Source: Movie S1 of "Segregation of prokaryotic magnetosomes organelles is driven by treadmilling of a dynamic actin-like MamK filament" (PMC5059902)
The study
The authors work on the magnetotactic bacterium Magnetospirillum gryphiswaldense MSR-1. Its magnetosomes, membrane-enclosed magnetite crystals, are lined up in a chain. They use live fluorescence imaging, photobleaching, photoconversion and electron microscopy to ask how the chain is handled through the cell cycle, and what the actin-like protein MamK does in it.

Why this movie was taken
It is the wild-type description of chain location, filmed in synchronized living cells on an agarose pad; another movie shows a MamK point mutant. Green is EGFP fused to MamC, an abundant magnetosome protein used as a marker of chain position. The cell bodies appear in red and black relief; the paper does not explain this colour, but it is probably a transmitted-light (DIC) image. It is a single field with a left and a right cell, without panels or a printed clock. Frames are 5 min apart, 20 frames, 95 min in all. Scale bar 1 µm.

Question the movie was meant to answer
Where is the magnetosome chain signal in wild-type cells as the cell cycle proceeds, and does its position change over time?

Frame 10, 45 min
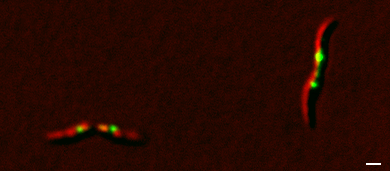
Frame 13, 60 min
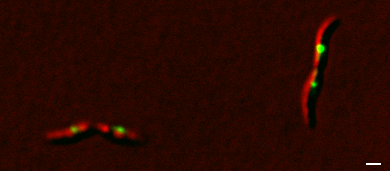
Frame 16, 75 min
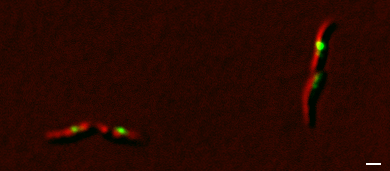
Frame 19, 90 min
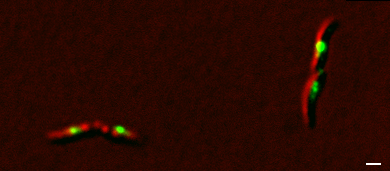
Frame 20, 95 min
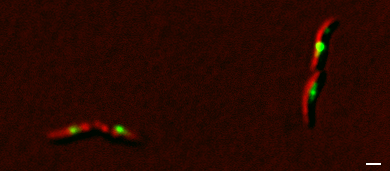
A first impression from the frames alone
The two halves of one chain segregate one after the other, with the brighter half leaving first. Once the bridge between the halves is broken at about 50–55 min, the larger half moves about 0.5 µm poleward in 10 min while the smaller half stays put. The smaller one clears the division site only at about 75–80 min and is still short of its daughter's centre at 95 min. In the left cell both halves move together. A single symmetric machine would move both at once, so each half may be released or captured separately, for example by its own MamK filament or by a residual tether to the division site. The cause is inference.

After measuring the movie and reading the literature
One half of a magnetosome chain leaves late
In one of two dividing magnetic bacteria, one half of the split chain of magnetic organelles moved about half a micrometre away from the division site while the other half, still in focus, stayed put and followed roughly 20–35 minutes later; in the other cell the halves left nearly together, with the dimmer one slightly first.

Magnetospirillum splits its magnetosome chain at division, and each half travels from the new pole toward the middle of its daughter. The first reader saw the halves of the right cell leave one after the other, the brighter first, and took the left cell as symmetric.

What cannot be tested comes first. There is one wild-type movie with two dividing cells, no focus stack, no MamK label and no record of pole age. The mutant movies mostly lack relocation. So the cause is open, and nothing can be said about how common the event is.

In 1 of 2 cells the sequential departure is clear. At 50–60 min the upper half of the right cell moves 0.49 µm from the site, against earlier 10-minute changes of 0.04±0.08 µm, and 0.36 µm toward its own pole. The lower half moves −0.03 and +0.03 µm and is sharp. It clears the site at 80 min and is 2.30 µm from its pole at 95 min. Moving the assumed site by up to 0.27 µm leaves a lag of 20–35 min.

Some measurements count against a strong version. From 65 to 80 min the lower daughter is out of focus, as may happen when hand-focusing on daughters that shift against each other, so its release is only placed between 60 and 85 min. Its late move toward its own pole passes 3 SD only with a 25–45 min baseline, not with the 0–30 min one. With the site placed higher, its trailing edge starts to move at 50–65 min, though its half-time stays at 80.

The left cell is nearly synchronous: 5–10 min apart from the site, 0–5 min apart in half-time against own poles, part of it from the daughter's outward shift. There the dimmer half is first. Brightness therefore does not predict order: one cell each way.

The paper notes that the right cell repositions its chains after cytokinesis and shows it in Fig. 1a. It plots only the left cell as a kymograph and pools the displacement data. The nearest other live study, in AMB-1, compares daughters by brightness. Left as new is the timing between the two halves of one cell.

Separate start times, with MamK growing from the pole in each daughter, fit without changing the published model. A tether at the septum would look the same. Re-pairing the authors' tracks by mother cell, with focus stacks, would decide whether this is more than one unusual cell.

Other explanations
1. Residual tether of the lower half to the division site, about 25%. For: its tail stays within 0.4 µm of the site until 75 min. Against: small spots ahead of it at 65–70 min and no tether is imaged. Not separable from a late-starting filament.
2. Tilt or roll of the lower daughter hides its motion, about 15% as full cause. For: defocus at 65–80 min as the daughters shift. Against: no movement at 50–60 min while sharp; lower pole stays at 7.95–8.07 µm from 50 min. It does blur the release time. Refuting focus stacks do not exist.
3. Elongation or displacement of one daughter, about 10%. Accounts for part of the left cell's stagger. In the right cell the upper half still gains 0.36 µm on its own pole at 50–60 min.
4. Brightness sets the order, under 10%: 1 of 2 cells each way.
5. Old- or new-pole age: cannot be tested, ancestry not filmed.

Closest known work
Nearest: PMC5059902 (source, opened): same cells; gives pole-to-midcell motion and its spread before or after cytokinesis. Left as new: the timing of one half against the other inside the right cell, 1 cell.
PMC5550748 (opened by keyword; AMB-1, MamC-GFP kymographs through division): chains are static and daughters are compared by brightness; no departure times in the passages read, figures not seen.
PMC6414705 (opened by keyword; PopZ in MSR-1): cites unidirectional septation and chain splitting; no pair timing in the passages read.
PMC10653835 (opened by keyword): summarises MamK-driven repositioning; no pair timing in the passages read.
PMC9512821, PMC13170167: search openings only, not opened.
Katzmann 2011 (asymmetric septation) is cited by these papers and was not opened.

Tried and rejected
Drift and growth (site and own-pole frames: order in the right cell stays). Site placement (±0.27 µm, order and lag stay). Defocus (begins at 65 min, after the upper half has moved 0.49 µm). Saturation (medians and edges used, not peak height). Repeated frames (smallest frame-to-frame difference 2.5 grey levels). Brighter-first rule (1 of 2 cells each way). My first draft's claim that the left cell repeats the stagger by 10–15 min: narrowed to 5–10 min by centre position from the site and about 0–5 min within the daughters. Mutant movies as controls (no regular relocation to time). Automatic width minimum for the septum jumped; a fixed site from the DIC gap was used.

